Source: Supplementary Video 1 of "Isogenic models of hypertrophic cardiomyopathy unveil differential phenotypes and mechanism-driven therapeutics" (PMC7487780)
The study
The authors use human induced pluripotent stem cell-derived cardiomyocytes carrying hypertrophic cardiomyopathy mutations (MYH7 C9123T or ACTC1 G301A), with isogenic controls, and compare calcium handling, contraction, metabolism and drug responses. CRISPR/Cas9 was used to insert the calcium sensor R-GECO1.0, driven by the CAG promoter, into the AAVS1 locus of five lines.

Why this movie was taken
It illustrates live imaging of cardiomyocytes expressing R-GECO1.0, which is brighter when calcium rises; resting brightness also depends on how much sensor a cell expresses. One panel, a field of many cells between black side bars. The display is false colour, apparently dark blue/purple for low signal through red and orange to yellow-white for high; there is no colour key. The caption mentions confocal line scanning, but the frames show a two-dimensional field. Genotype, treatment, day of culture, frame interval and scale are not given for this movie. No pacing is mentioned.

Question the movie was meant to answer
Can the inserted sensor be used to follow calcium in living cardiomyocytes, and how does its signal behave over time and from cell to cell?

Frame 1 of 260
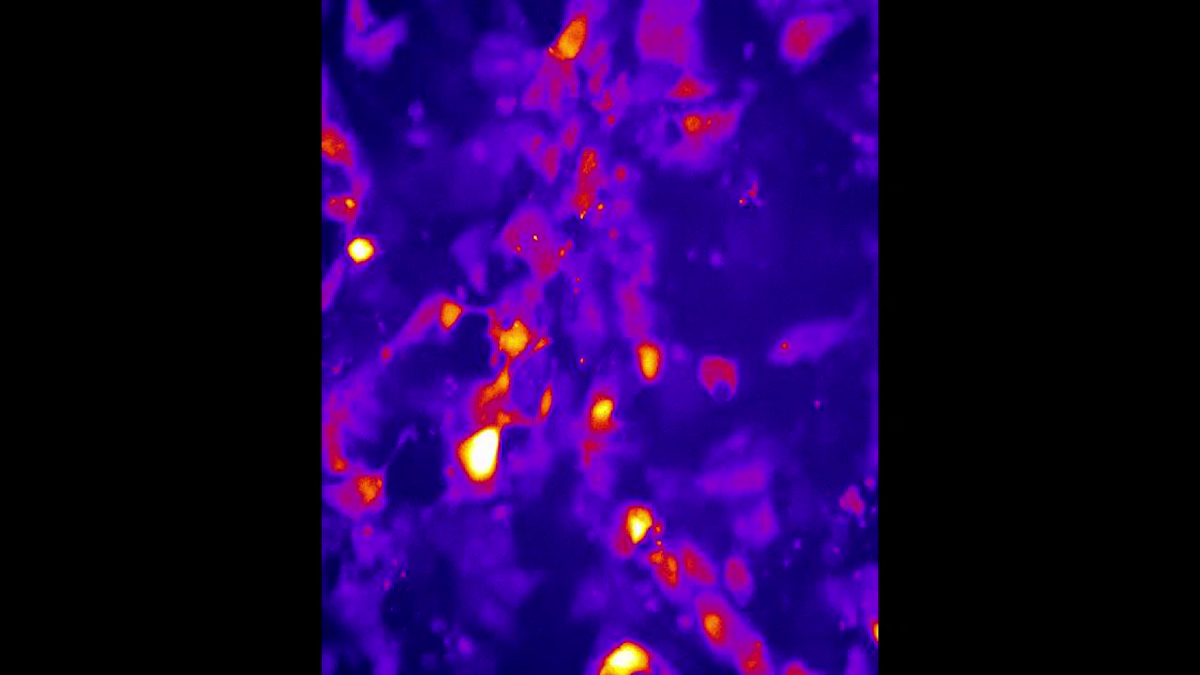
These are human stem cell-derived cardiomyocytes in a sparse network, with some cells elongated and joined to neighbours by thin processes and others compact. In cardiomyocytes generally, each action potential opens L-type channels, and the entering calcium triggers ryanodine receptors to release far more from the sarcoplasmic reticulum. Calcium on troponin C switches on contraction, then SERCA and the sodium-calcium exchanger clear it and the cell relaxes. Stem cell-derived cardiomyocytes are immature and often fire without pacing, and gap junctions can spread that firing between touching cells. R-GECO1.0 joins calmodulin to a red fluorescent protein and brightens when calcium binds, so the movie tests whether these cycles can be followed cell by cell.

At this moment the cells differ widely: most give low or intermediate sensor signal, while a few compact cells are near the top of the display. One frame cannot separate high calcium from abundant sensor or a thick, rounded cell body, and a rounded bright cell could also be stressed and calcium-loaded. Bright oval cores in some elongated cells may be nuclei, which untargeted sensor can enter, or simply thicker cytoplasm. The small puncta are probably sensor clumped or held in lysosomes. Whether the dim cells are in diastole will show only if they brighten and fall again.

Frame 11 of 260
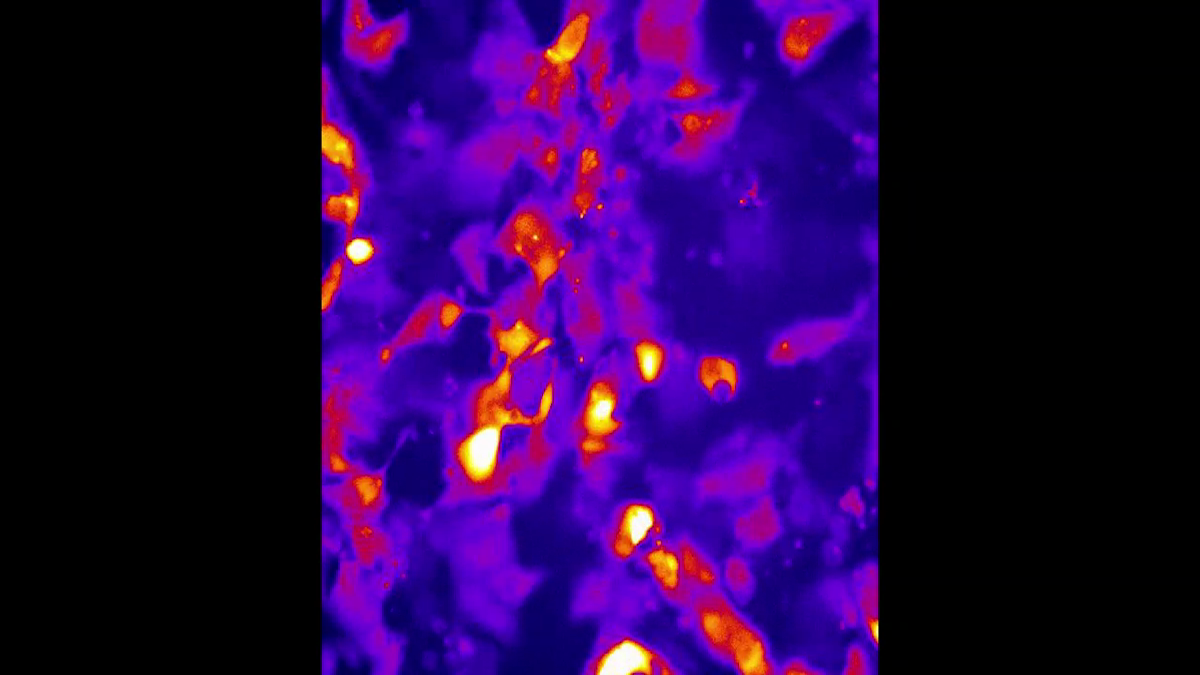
Many of these cells have just entered a calcium transient, and they did so almost together. Through frame 9 most stay low, and several fade slightly, including the bright round cell, consistent with SERCA and the exchanger finishing recovery from an earlier beat. By frame 11 the R-GECO1.0 signal has jumped in cells across the field, a fast rise that fits release through ryanodine receptors after an action potential. Isolated puncta barely change, arguing against a lamp flicker and supporting trapped or clumped sensor.

Near-synchrony suggests conduction through gap junctions, probably including connections through dim or out-of-focus cells, but no wavefront is resolved. A compact central cell and the elongated group at the lower edge had already brightened by frame 6, one sampled image before most others. They may lead this same beat because they lie near its origin; a separate pacemaker is possible, but one early rise does not show it. The round cell's dip and recovery make fixed calcium overload less likely, although its high baseline could still reflect thickness or abundant sensor.

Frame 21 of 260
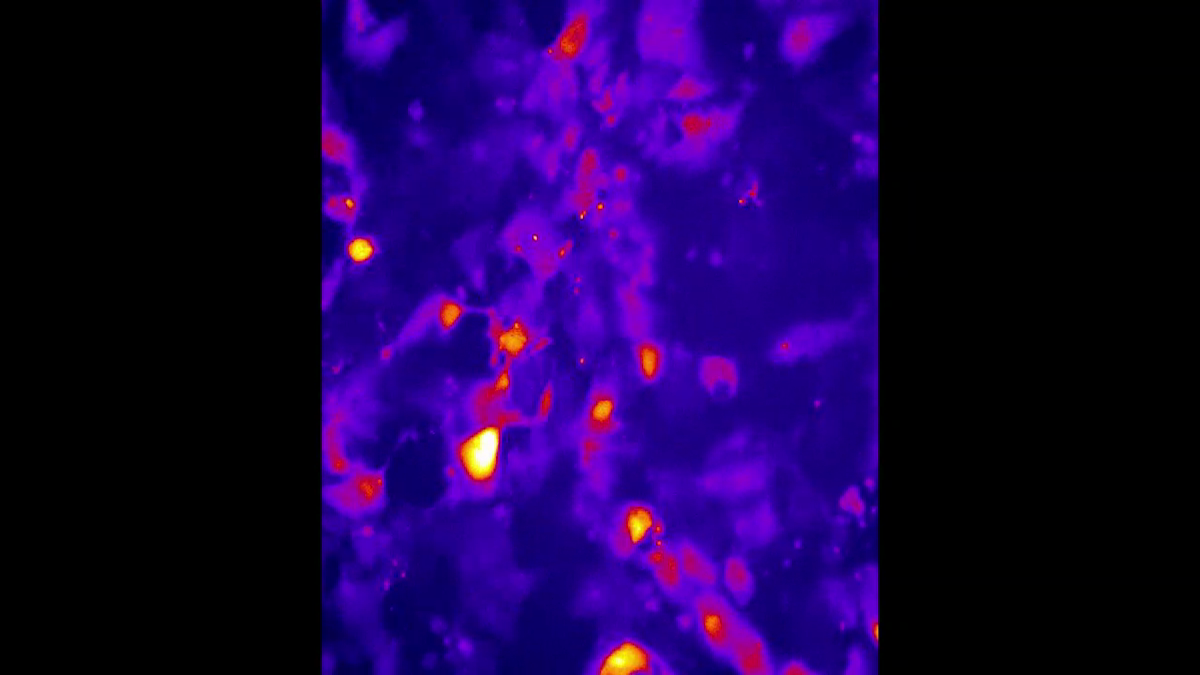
The cells are now relaxing: SERCA is probably pumping calcium back into the sarcoplasmic reticulum while the sodium-calcium exchanger exports the rest, so R-GECO1.0 dims across the field. It falls by frame 16 and again by frame 21; the near-identical images between are probably repeats, so the steps are not biological pauses. Recovery looks slower than the upstroke, as is usual in cardiomyocytes, though calcium unbinding from the sensor also slows the visible decay (its half-time in solution is about 120 ms, PMC3586699).

Cells recover unevenly. The large central cell loses about half its rise by frame 16, whereas the elongated cell at the upper edge is still at its peak through frame 19, so it may have risen later rather than cleared more slowly. One small cell beside the lower elongated group hardly changes. Puncta persist as the surrounding cytoplasm dims, again favouring trapped sensor and arguing against bleaching. The round cell dims too, so its calcium still cycles. Several oval cores outlast their surroundings; these may be nuclei, where calcium clears more slowly in ventricular myocytes (PMC6373492), or thicker cell bodies.

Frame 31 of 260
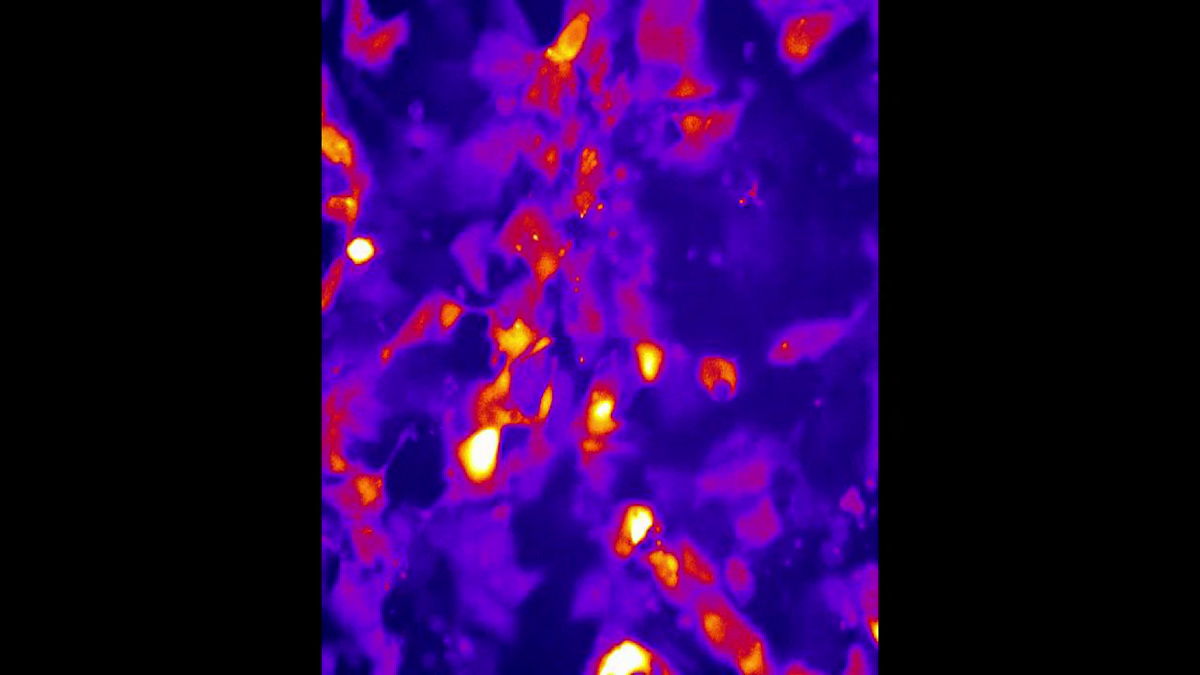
The cardiomyocytes fire a second, nearly simultaneous beat. They stay low through frame 24, then by frame 26 R-GECO1.0 jumps in cells across the field, as expected if an action potential has again triggered sarcoplasmic reticulum release. The upstrokes are about 15 frames apart, but two beats cannot establish a rhythm. Cells barely visible at rest, such as the angular one beside the large central cell, now brighten too, so low resting signal does not mean inactivity.

The lower elongated group rises with the field this time, within the same sampled step, weakening the idea of a separate pacemaker. The small cell beside it rises only marginally; it may be weakly responsive, or not a cardiomyocyte at all.

By frame 31 the large central cell and left-edge cells have begun to dim, while the elongated upper cell brightens further to its peak. It also peaked later last beat, so it probably activates later or releases calcium more slowly; its later recovery need not mean slower clearance. The round cell rises again, further against fixed overload, though display saturation hides its peak.

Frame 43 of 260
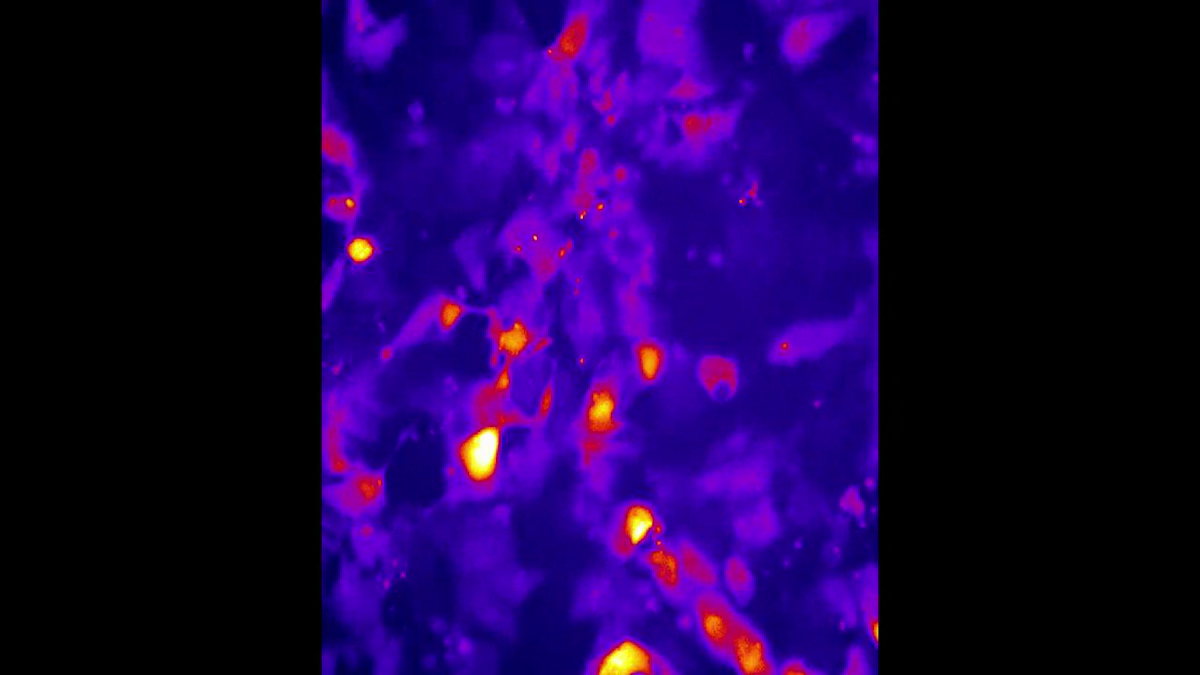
The cardiomyocytes complete relaxation from the second beat, with R-GECO1.0 dimming across the field by frame 37 and again by frame 41 as SERCA and the exchanger probably lower cytosolic calcium. The upper elongated cell, late to peak, has now faded clearly too, so it follows the others down rather than failing to clear. The round cell leaves saturation only by frame 41. In the elongated cell left of centre, the oval core stays bright while the cytoplasm around it fades, again fitting a nucleus or a thicker cell body.

The lower elongated group is the exception: it dims by frame 37, then brightens clearly at its lower end by frame 41 while most cells are still falling. This fits the group starting the next beat ahead of its neighbours, as it did at frame 6, because it lies near the origin of the beat or has its own pacemaker.

No field-wide upstroke has come by frame 43, so this interval already exceeds the previous 15 frames; with such stepped sampling, that is not evidence of arrhythmia.

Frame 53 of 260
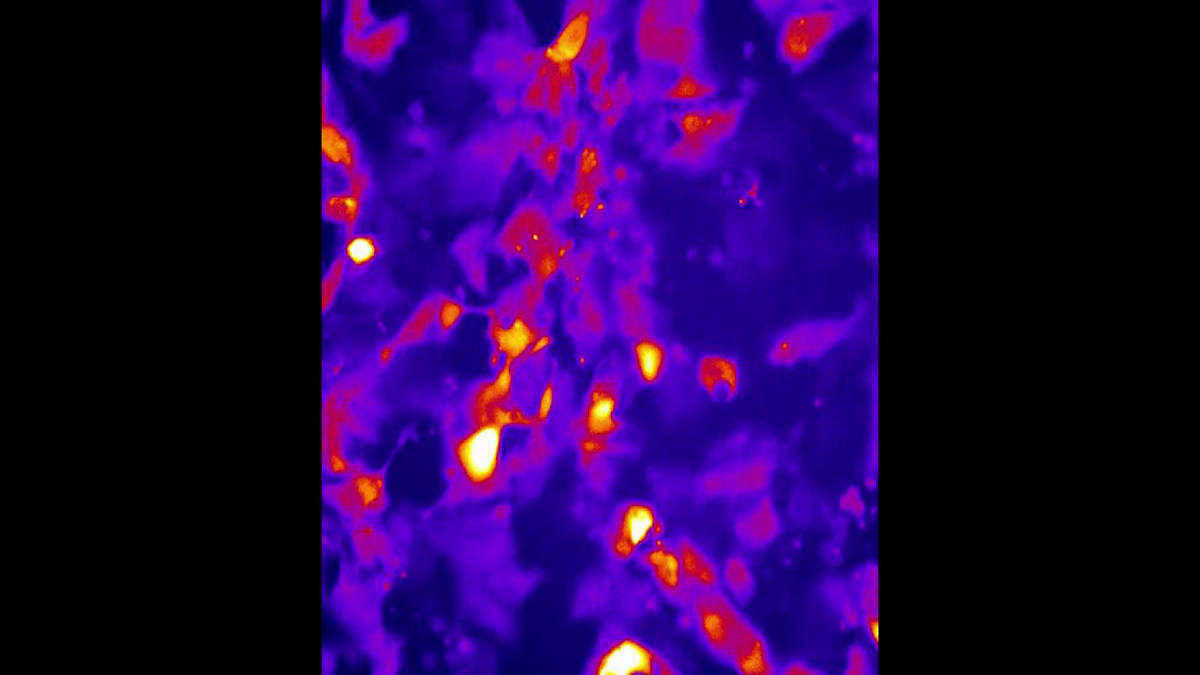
The cardiomyocytes fire a third shared beat. They rest through frame 45, then R-GECO1.0 rises across the field in one step by frame 46, again faster than the sampling resolves. This upstroke comes about 20 frames after the last, versus 15 before. Because new images arrive only about every five frames, that difference is barely resolved and weak evidence of irregular firing.

Recovery starts by frame 51 in the large central and left-edge cells, while the upper elongated cell is still brightening. This third repeat suggests a stable, cell-specific delay in its activation or release. The lower elongated group joins the upstroke but has already fallen back to about its pre-beat level or below, consistent with its earlier start. The small cell beside it barely responds, with a slight rise as its neighbours rise.

In the elongated cell left of centre, cytoplasm brightens while the oval core barely changes. Thicker cytoplasm should rise too, so a nucleus with damped calcium changes, or an overlying unresponsive cell, is more likely.

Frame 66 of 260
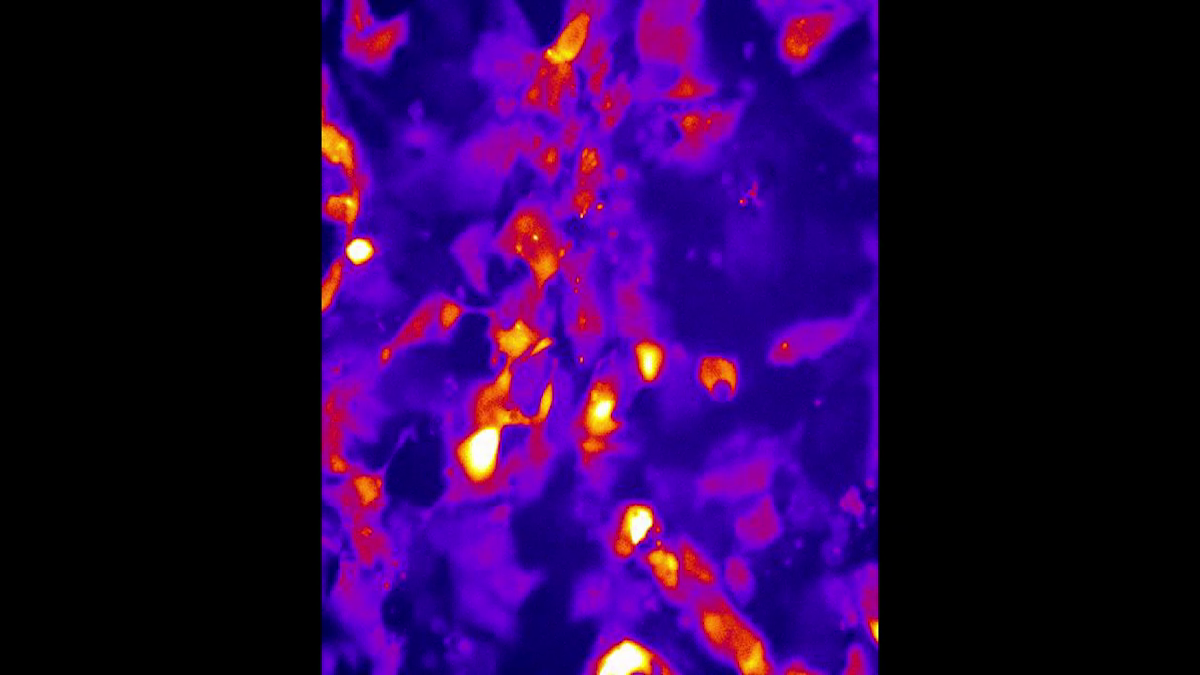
The cardiomyocytes finish the third beat and fire a fourth, and this time different cells enter it at different moments. R-GECO1.0 is low across most of the field by frame 57 and still low at frame 59. By frame 62 the lower elongated group and the compact cell to the left of the crescent-shaped cell are near their peaks, the crescent-shaped cell is about halfway up, and the large central and left-edge cells have risen only slightly. The upper elongated, narrow and round cells have not begun to rise. The rest of the field follows by frame 66.

The compact cell and lower group also led the first beat, so this probably marks an early-activating region, with excitation then reaching the other cells through gap junctions. These cells could instead fire independently just ahead of the rest. Scan order could exaggerate the lead, but cells at the lower left, level with the leaders, are only about halfway up, so it does not explain it well.

Field-wide upstrokes now appear about 15, 20 and 20 frames apart, compatible with fairly regular firing given the coarse sampling.

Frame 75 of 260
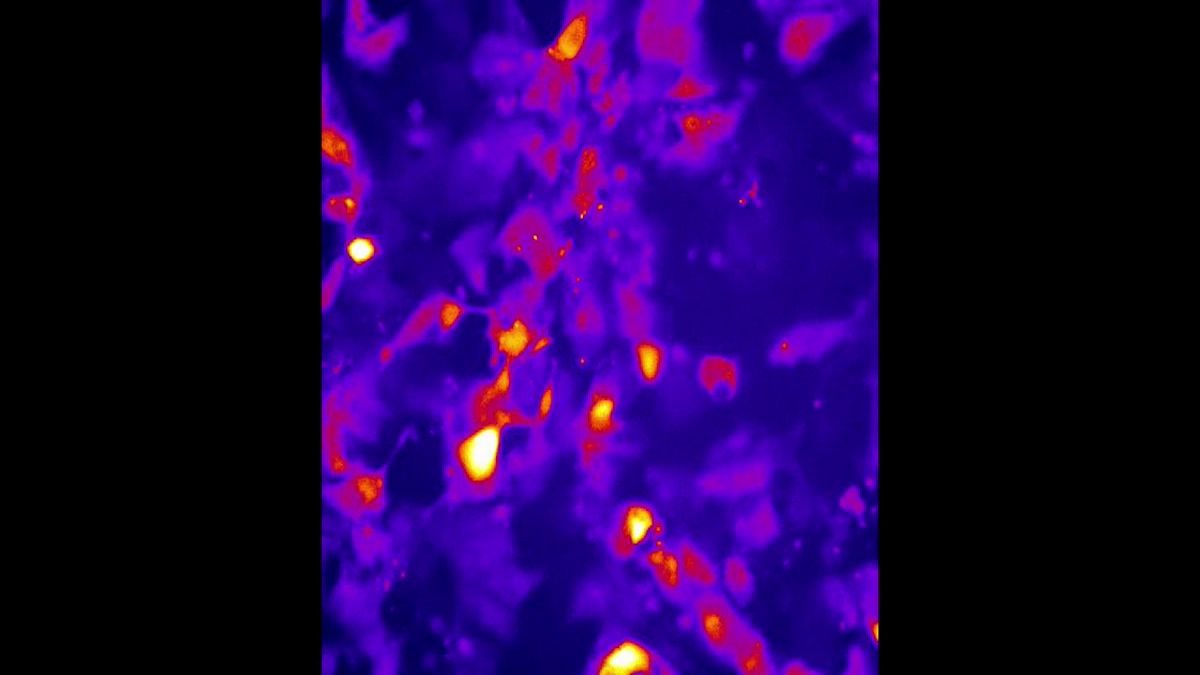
The cardiomyocytes are relaxing from the fourth beat, as SERCA and the sodium-calcium exchanger probably lower cytosolic calcium again. R-GECO1.0 falls across most of the field by frame 71; the unchanged signal through frame 75 probably comes from repeated images, so it is not evidence of a plateau in calcium.

The large central cell gives a useful comparison: it rose after the early-activating cells, yet has already lost much of its signal by frame 71. The upper elongated cell had not begun to rise at frame 62, and it remains near its peak now. The central cell therefore started ahead of it, and their different recovery can follow from that order without different clearance. The crescent-shaped cell and lower elongated group also fade, so their early activation did not leave calcium persistently raised.

In the elongated cell left of centre, the cytoplasm dims while the oval core barely changes, consistent with damped nuclear calcium or an overlying unresponsive cell.

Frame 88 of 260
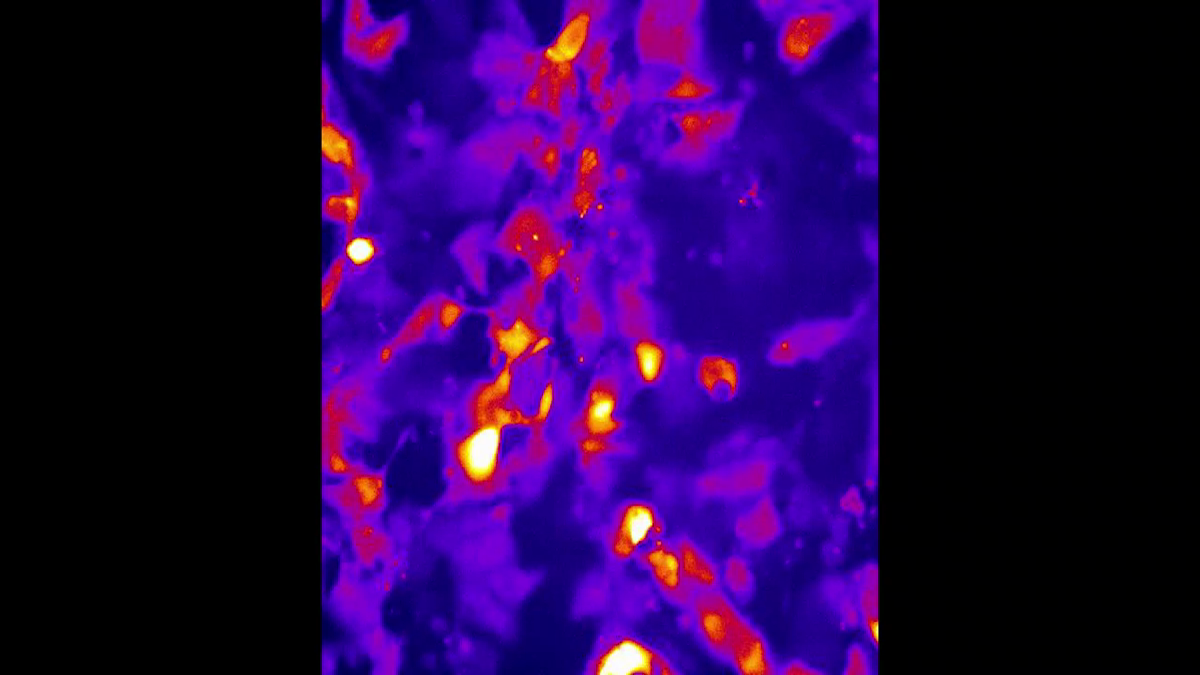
The cardiomyocytes finish clearing calcium from the fourth beat, then fire a fifth. R-GECO1.0 reaches its low by frame 77, when even the round cell leaves saturation, and is up across the field by frame 81. That cell therefore still handles calcium beat by beat.

No early region stands out this time, which does not rule one out: the spread may simply have fallen between two samples. The fourth beat was caught partway through its spread, so the early-activating cells show about 20 frames between upstrokes and the later ones about 15. The shorter interval is thus weak evidence of irregular pacing.

By frame 86 the large central cell and lower elongated group have begun to dim, probably as SERCA and the exchanger overtake release. The narrow cell above the centre and the cluster below the upper elongated cell instead brighten slightly further, so they peak later, perhaps through delayed activation or slower release.

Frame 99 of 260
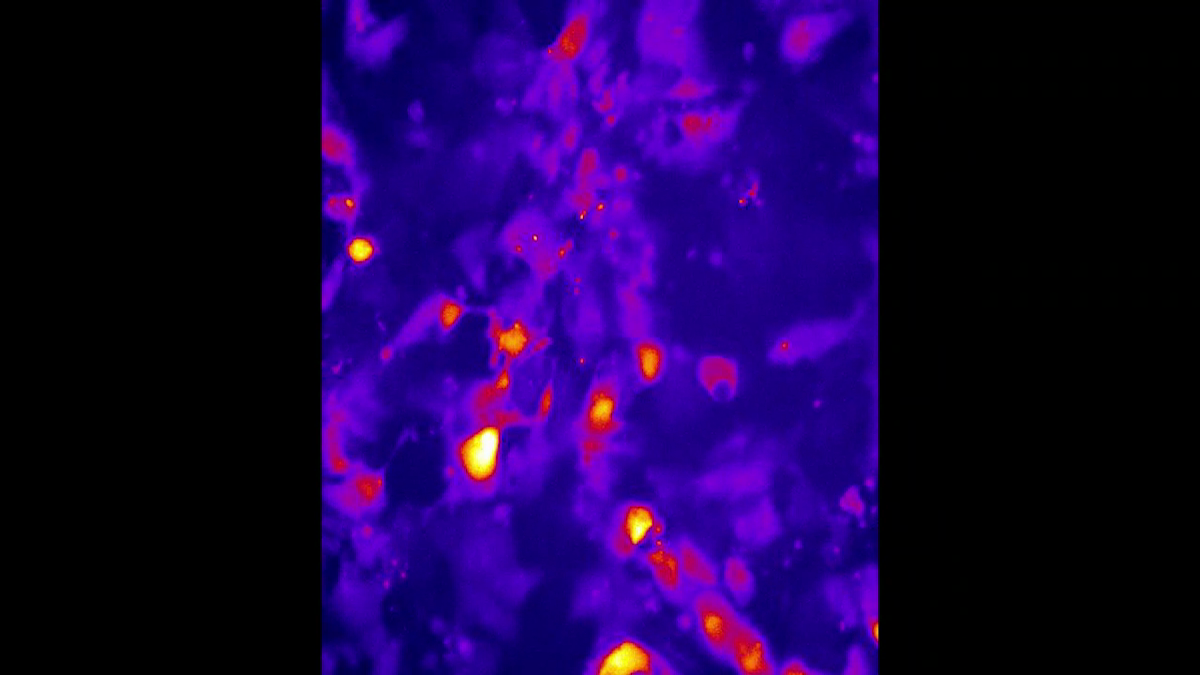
The cardiomyocytes are relaxing from the fifth beat, and calcium removal slows as they approach rest. R-GECO1.0 drops sharply across most of the field by frame 92, then less by frame 97. That pattern fits SERCA and the exchanger working fastest while cytosolic calcium is high, although sensor unbinding also shapes the decay.

The large central cell loses most of its signal in the first step, whereas the upper elongated cell, which peaked a step later, is still fading in the second. Counted from its own peak the upper cell falls no more slowly, so a late start explains its late recovery better than weak clearance. The cluster below that cell and the narrow cell above the centre also peaked late but decline with the field, favouring delayed activation over impaired clearance. The round cell leaves saturation only by frame 97.

The lower elongated group brightens again by frame 97 while most cells are still falling, as it did before the third beat. It has probably begun the next beat early. No field-wide sixth upstroke has appeared, which is still within the earlier range of intervals.

